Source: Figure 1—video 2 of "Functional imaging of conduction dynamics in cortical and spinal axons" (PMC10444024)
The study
The authors grow primary rat embryonic cortical or spinal motor neurons on high-density microelectrode arrays (26,400 electrodes, 17.5 µm pitch, 3.85 × 2.1 mm) and develop a way to draw axon shape from extracellular action potentials alone.

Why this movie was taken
It shows the method on a motor neuron culture; 15 neurons are handled one after another. Left: a still micrograph of the culture, fixed after recording at 12 days in vitro and stained for β-III tubulin, with computed traces laid on top; trace colour gives neuron number (1–15). Right: spontaneous electrical signal over the whole array, in grey scale (black −10 to white +10 µV), with the same traces coloured by conduction time (blue to cyan-green, 0 to over 10,000 µs). In a related figure a filled circle marks the putative soma. Timeframes are 50 µs apart; the printed clock is in µs and appears to restart for each neuron. Scale bars 200 µm.

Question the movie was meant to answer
Where, and with what timing, do electrical signals from each motor neuron travel across the array?

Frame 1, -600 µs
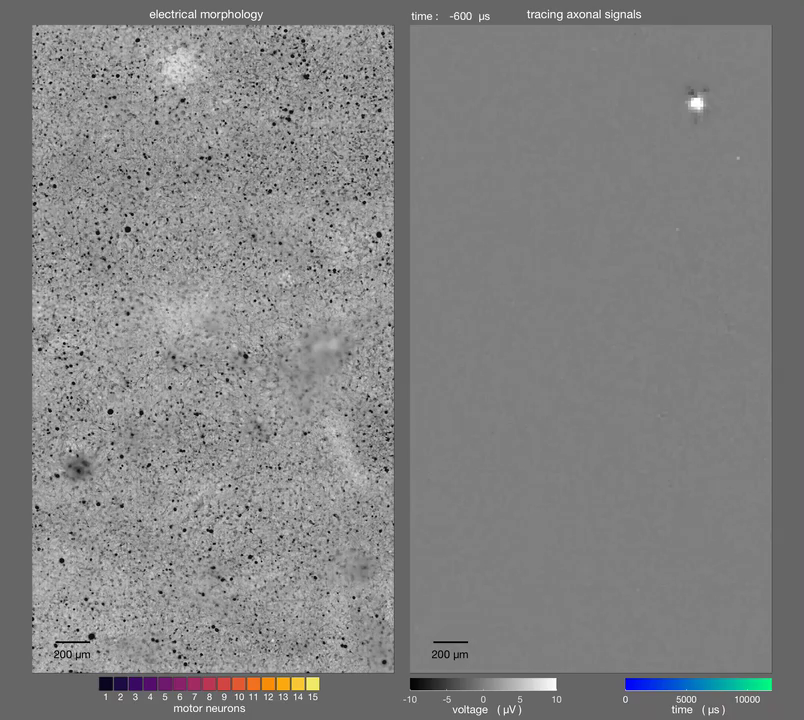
Rat spinal motor neurons grow here as a dense network directly on electrodes, and β-III tubulin staining after fixation shows a mat of fine neurites with many dark bodies among them, probably mostly somata. No axon can be followed by eye in that mat, so the experiment uses the neuron's own firing to pick it out. In neurons generally, a spike starts at the axon initial segment, where sodium channels are densest. Inward sodium current makes the nearby fluid negative, while current leaving adjacent membrane makes it positive. As each stretch of axon brings the next to threshold, a small negative sink should travel outward into the branches, and its arrival times give path and conduction velocity.

The first neuron is at the earliest stage of its spike, with no propagation yet. One region about 100 µm across, near one end of the array, is at or above +10 µV, with small negative patches at its edge; the rest stays near zero and no trace is drawn. This positivity is probably outward current around the soma and initial segment before the main sink develops, although filtering can also produce a positive lobe before a large spike. The quiet background suggests averaging over many spikes, so other neurons' activity cancels out.

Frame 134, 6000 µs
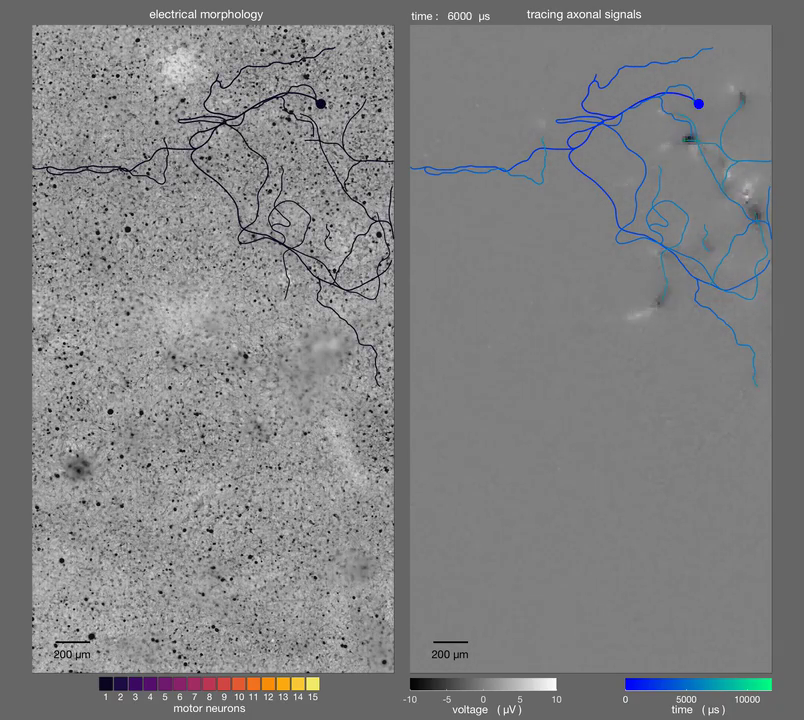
The neuron's spike has left the soma and run through a widely branched axon, splitting at forks and continuing along several branches at once; the lengthening traces record conduction, not growth. Each advancing front is a small negative sink with a positive patch ahead, as expected if inward sodium current drives outward current through the next stretch of axon. The main branches carry the spike roughly 1.5 mm by 2700 µs, about 0.6 m/s, plausible for a thin unmyelinated axon.

By 6000 µs activity has shifted to late distal branches, some close to the soma, so nearby places can fire milliseconds apart. One late signal comes back beside the route it took to the array edge, probably because the axon loops outside the array. The lower half stays silent, with no detectable branches there.

The main somatic sink appears between about -50 and 250 µs, as the spike starts. The soma region is positive again from about 600 to 1500 µs, then weakly negative until roughly 3000 µs. Positivity on both sides of the sink strengthens the filtering explanation, though potassium current could contribute to the later phase.

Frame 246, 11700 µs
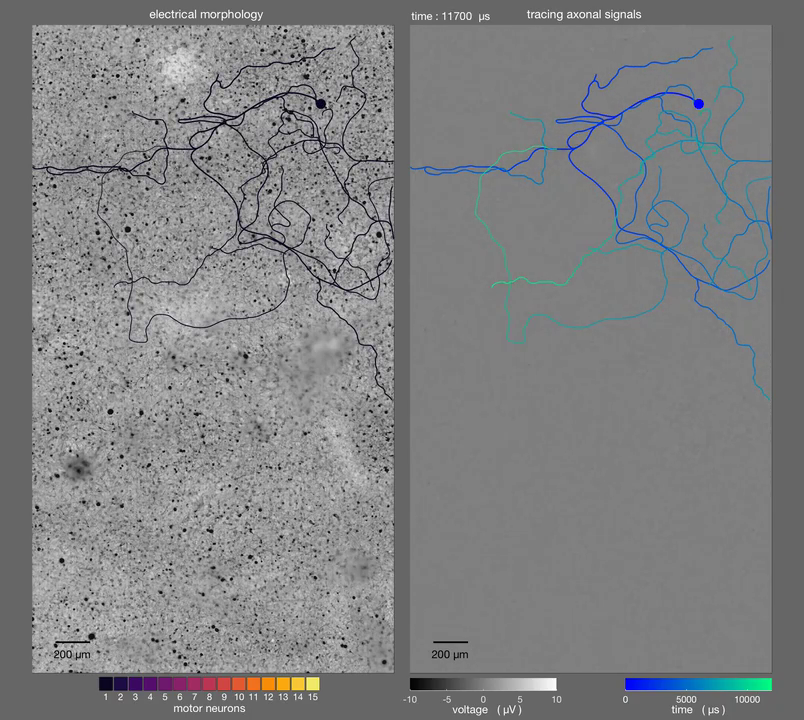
The spike now finishes in its most distant branches, and by 11700 µs the whole array is near baseline: no further propagation is visible. The positive patch that led one sink at 6000 µs lies on the path that sink then takes, supporting the local-current explanation. This branch carries the spike about 2.5 mm by 10800 µs, around 0.5 m/s and close to the earlier 0.6 m/s, so its late arrival mostly reflects a long, winding path rather than a marked slowing.

Its signal nevertheless fades from strong at 6900 µs to barely detectable after 9000 µs. Thinner distal axon carrying less current is the likely cause, but poorer contact with electrodes or timing jitter smearing the average could contribute.

A second late branch runs beside an early one, then turns away and crosses the long branch; its signal continues past the crossing, as expected for separately insulated membranes. The long branch also returns beside the early main axon, so neighbouring branches of one neuron fire many milliseconds apart.

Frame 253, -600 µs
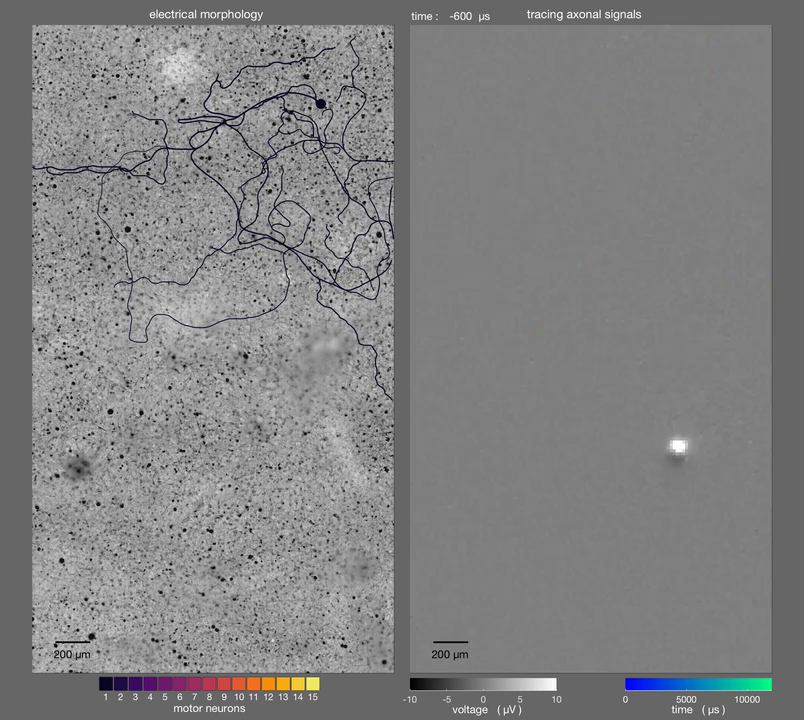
A second motor neuron is now at the start of its own spike. Its putative soma region, about 120 µm across, is at or above +10 µV roughly 2 mm from the first neuron's soma, and no conduction is visible yet. The clock has restarted, so this is a separate recording aligned to this cell's own firing, not a spike passed on by neuron 1.

The active site lies in the half that stayed silent during neuron 1's spike. Electrodes and excitable cells clearly work there, so that silence probably meant neuron 1 had no detectable branches nearby. Neuron 1's territory is now quiet in turn, as expected if averaging isolates one cell.

The same early positivity at −600 µs in a second neuron suggests a shared cause, either filtering or outward current before the main sink. A weaker negative patch lies on one side, facing away from neuron 1. It could be an early sink near the initial segment, or a dendritic or filtering effect; the route the axon takes should help decide.

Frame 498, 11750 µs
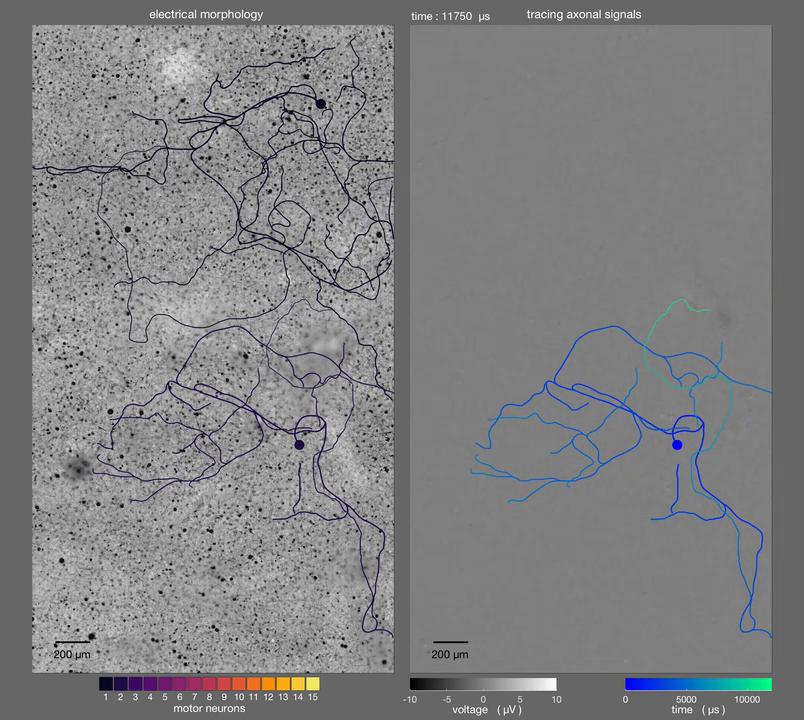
Neuron 2's spike starts at the soma, where a sink opens by 50 µs and is still strong at 350 µs, then spreads through its axon; at 11750 µs it is still travelling, with a faint sink just beyond the end of the longest branch. The axon leaves the soma on the side facing neuron 1, curls and divides, and by 1550 µs both branches carry the spike at about 0.6 m/s.

One branch runs toward the array's far end, doubles back past the soma and heads toward neuron 1's territory. Its front averages only about 0.3 to 0.4 m/s after 3650 µs, so unlike in neuron 1, it clearly slows. Distal thinning is the likeliest cause, since thin axons have higher axial resistance; its weak late signal fits.

The early negative patch lies opposite the axon's exit and turns strongly positive at 350 µs, then negative again near 1000 µs, always opposite in sign to the soma. That mirror pattern points to filtering around the large somatic signal, not to an early sink in the initial segment. A short process there also carries a signal away from the soma, perhaps a dendrite or second axonal root. The two arbors largely occupy separate territories, meeting near their border.

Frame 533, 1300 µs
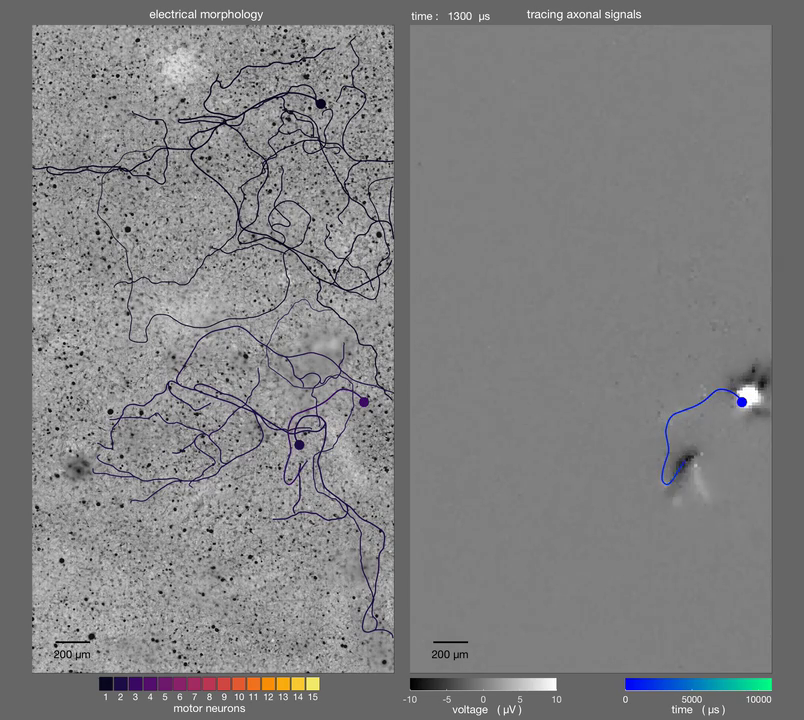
A third motor neuron, near the array edge, now fires, and this spike shows how it starts. At 100 µs a sink opens beside the still-positive soma region, on the side the axon leaves; by 400 µs a sink about 140 µm across covers that region. Spike initiation in the initial segment followed by invasion of the soma would explain this order, with the soma first supplying outward current. Filtering may still explain the positivity at −250 µs, before this sink. By 1000 µs the soma is positive again, from potassium current, filtering or both.

The axonal spike covers about 1 mm by 1300 µs, roughly 0.8 m/s, faster than in the first two neurons. It seems slower at the hairpin than just before it. Two positive prongs now lie ahead, perhaps an approaching fork, whose extra membrane could delay the spike, or another bend.

This axon passes within 100 µm of neuron 2's soma, which shows no time-locked spike, so territories do overlap.

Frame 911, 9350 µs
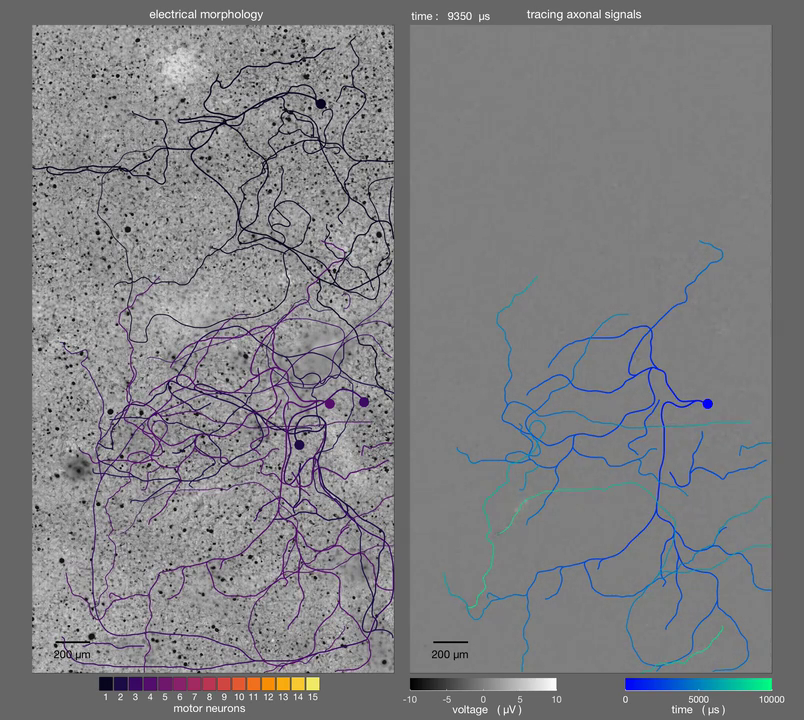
Neuron 3 finished its spike before this interval ended; the cell now firing is a fourth, with its soma about 200 µm away. Neuron 3's axon carried the spike around the array's lower half and back to within 0.4 mm of its soma by 7600 µs, some 6.5 mm at 0.8 to 0.9 m/s, with no overall slowing. One of its positive prongs became a second bend; the other lies near a short branch drawn unattached, which supports a fork there.

Unlike earlier late signals, this one was strong: a sink about 100 µm across, from which several branches then carried activity. Probably many branches arise there with good electrode contact, though a coupled neighbour firing in step is possible.

Neuron 4's axon splits close to the soma and forks repeatedly, so by 3050 µs many tips conduct at once, at about 0.5 m/s. By 9350 µs only thin late branches remain active, one having averaged roughly 0.3 m/s, consistent with distal thinning. Its arbor overlaps much of neuron 2's, so separate territories are not the rule.

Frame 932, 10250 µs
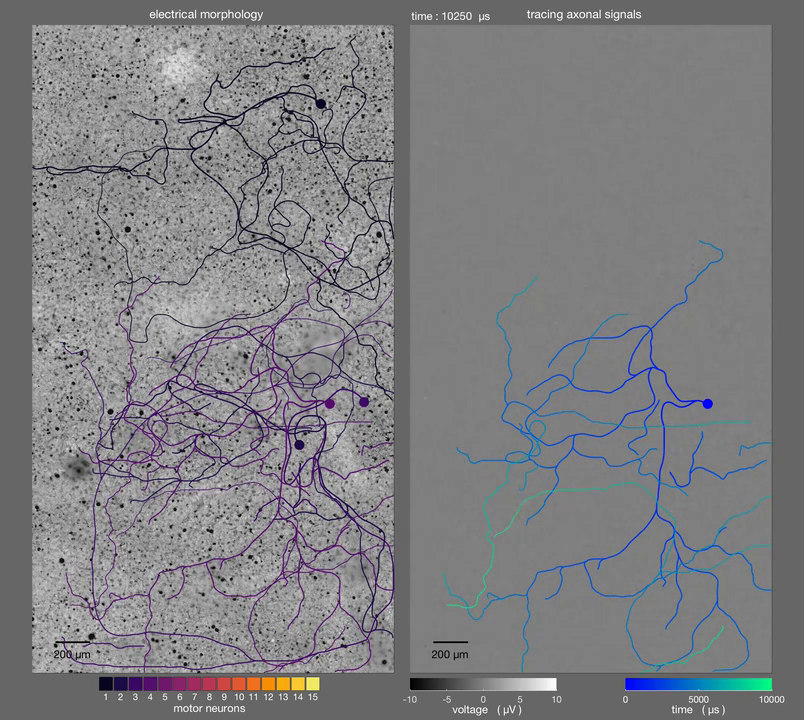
Neuron 4's spike is finishing in its last distal branches. One tip carries it about another 120 µm by 9650 µs, roughly 0.4 m/s, then adds only a few tens of micrometres before its trace stops by 9950 µs. By 10250 µs the array is at baseline. The branch may truly end there, or its thin tip may generate too little current to detect above noise.

A second late branch, still weakly active at 9350 µs, is traced only a short way further, to where it meets an older branch of the same axon. Judging from the first tip's speed, the spike passed that point over a millisecond earlier, so the two signals did not collide there. More likely the late branch ends or runs alongside its sibling below detection; branches of one axon can touch without fusing. The movie cannot separate these possibilities.

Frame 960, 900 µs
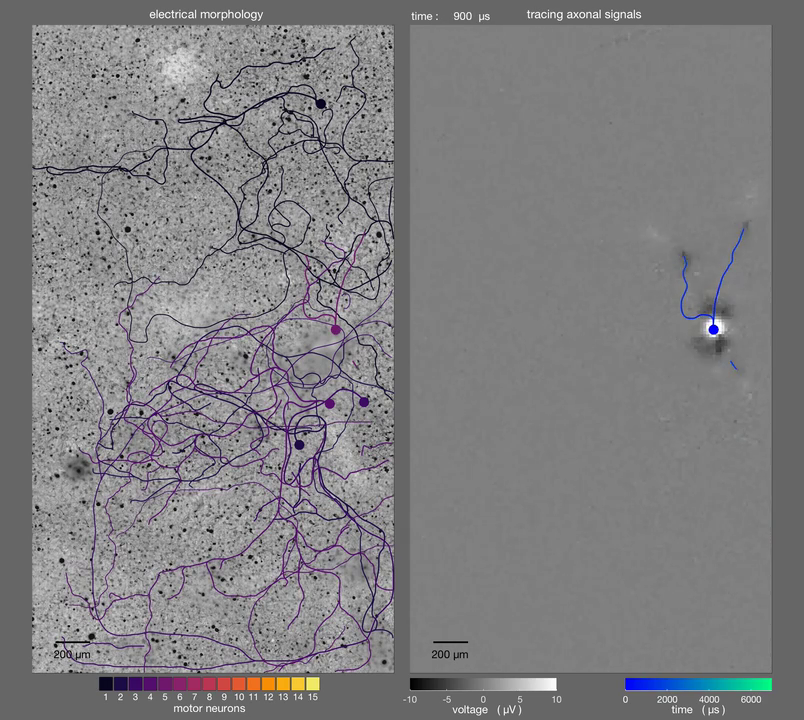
A fifth motor neuron now fires about 0.4 mm from neuron 4's soma, and by 900 µs its spike is travelling out along two axonal branches toward neuron 1's territory. The branches divide next to the soma and carry the spike in parallel at 0.6 to 0.65 m/s, each sink led by a faint positive patch.

At 300 µs a sink lies at the soma and on its axonal side, flanked by strong positive regions; by 600 µs it has spread toward the opposite side. As in neuron 3, this fits initiation near the initial segment followed by invasion of the soma.

Both before the spike and at 900 µs, the soma region is positive with weak negative flanks, an inverted copy of the 300 µs pattern. As in neuron 2, this favours filtering.

A short detached trace on the soma's far side also carries signal outward, perhaps in a dendrite or another axonal branch.

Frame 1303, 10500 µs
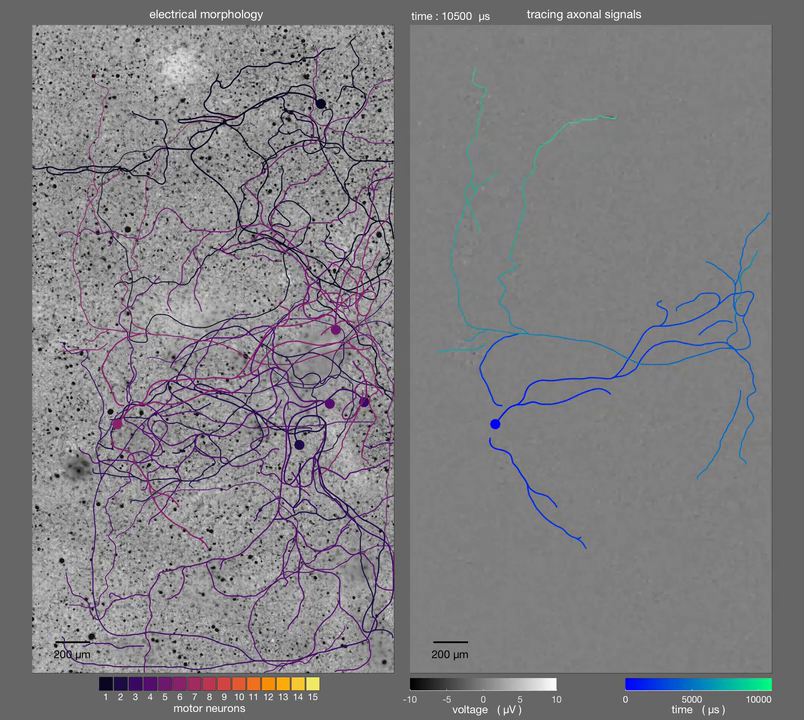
Neuron 5's spike finishes and a sixth motor neuron, 1.4 mm away, fires and falls silent by 10500 µs. Neuron 5 still had several active tips at 3600 µs; the branch following the array edge averaged about 0.4 m/s from then to 6600 µs, roughly two-thirds of its early speed, again consistent with distal thinning.

Neuron 6's spike crosses the array at about 0.65 m/s, forks, and then one branch carries it back to about 0.5 mm from its own soma. On the way, at 4800 µs, this returning sink is strong, with a positive patch ahead. Beyond there the axon divides into weaker branches that conduct at about 0.35 to 0.45 m/s, as expected if a thick parent splits into thinner daughters, though electrode contact also affects amplitude.

Another process near the soma first shows a signal around 1200 µs, then carries it outward at about 0.5 m/s to where this late signal passes. The spike arrives from opposite sides milliseconds apart, so the two probably touch or overlap without being continuous. The process conducts much like the axonal branches, so it is probably another thin branch whose first stretch is undetected, though a dendrite is possible.

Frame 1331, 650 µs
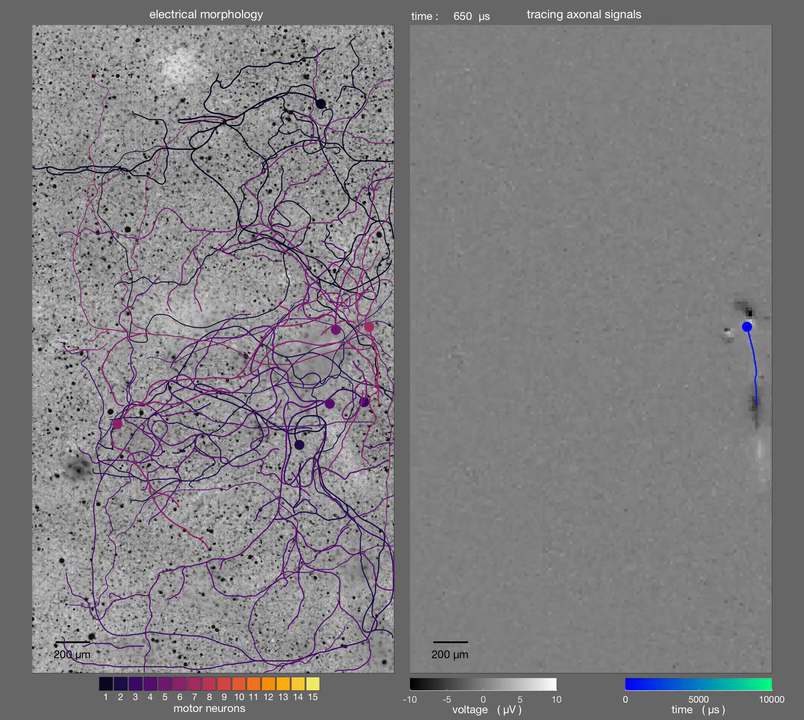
A seventh motor neuron, about 190 µm from neuron 5's soma, now fires and sends its spike down one unforked axon along the array edge. At 50 µs a sink sits at the putative soma, between a strong positive region on the far side and a weaker one on the axonal side. By 350 µs the sink has divided. One part is already about 300 µm down the axon and then advances at roughly 0.6 m/s; the other shifts slowly into the far region, at about 0.2 m/s. The axonal sink lands where the positive patch had been 300 µs earlier, and does so again by 650 µs, as local-current spread predicts.

The slow part is probably the spike invading the soma and dendrites backward, so the marked "soma" may really be the initial segment. The weak inverted pattern around it before the spike again favours filtering.

The axonal front, now weaker, passes about 90 µm from neuron 3's soma, which shows no time-locked spike.

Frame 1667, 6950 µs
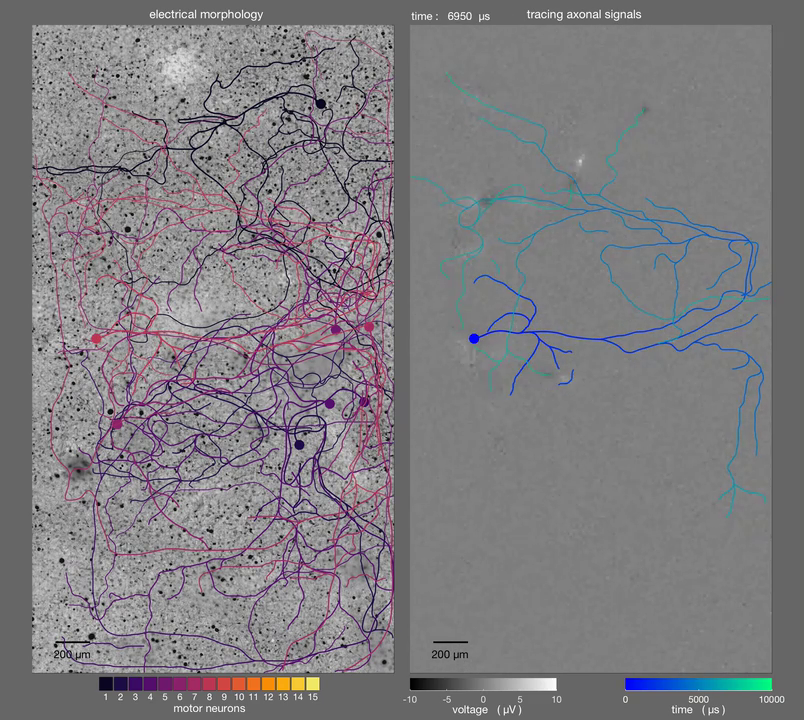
Neuron 7's spike finishes and an eighth motor neuron, near the opposite edge, sends its spike across the array and back. Neuron 7's axon does fork beyond the stretch seen earlier; one branch apparently loops outside the array, returns within about 100 µm of its soma around 6 ms, and shows no marked slowing by 6050 µs.

Neuron 8 compares parent and collateral in a single spike. By 1250 µs its main axon has conducted at about 0.8 m/s, while side branches near the soma average only 0.4 to 0.45 m/s, probably because they are thinner. The main signal keeps about 0.75 m/s through the hairpin and is still strong at 3950 µs; three onward branches then average about 0.55, 0.4 and 0.3 m/s and weaken, again fitting division into thinner daughters.

By 6950 µs, late branches have returned to the soma and crossed the early axon, with no second large somatic spike. From 6050 µs another sink runs back along the older trunk, opposite to the first front and about 2 ms behind it, with a positive patch ahead. A branch that turned near the edge and doubled back beside its parent would explain this. A spike reflected into the trunk itself seems less likely, as nothing continues back along it toward the soma.

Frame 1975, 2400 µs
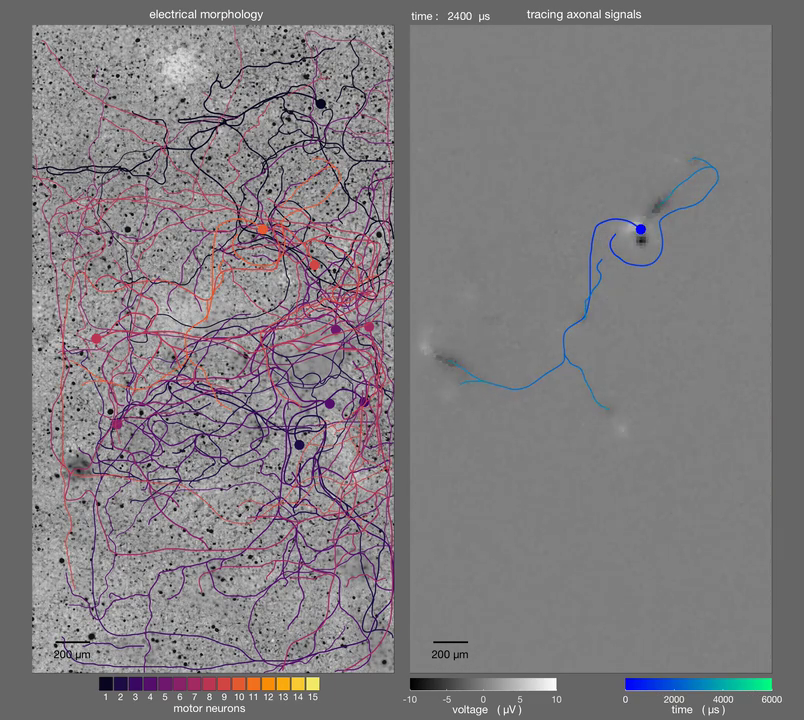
Neuron 8's spike finishes, and the sink that ran back along the older trunk continues into a new branch starting where its positive patch lay. It leaves the trunk at about 0.3 m/s along a path not used before, which supports a returning branch rather than a reflected spike.

Neuron 9 then sends its spike two ways. One branch carries it around the array's edge and back to about 0.55 mm from its soma by 6850 µs, at roughly 0.8 to 0.9 m/s from 1750 µs onward; a late branch brings it to within about 150 µm by 8050 µs. Like neuron 3's axon, it does not slow markedly before forking into many active branches. The other branch has the stronger sink at 1750 µs, yet is traced only about 0.7 mm further. It may end there or lose electrode contact.

Neuron 10, about 370 µm away, now conducts through several tips, the longest averaging about 0.8 m/s. Another branch loops around and sends its spike back toward the soma. The soma region, strongly positive at -350 µs, holds a compact sink at 2400 µs. Filtering or a late somatic current could cause this; a second spike is less likely, as no second sink is visible on the adjoining axon.

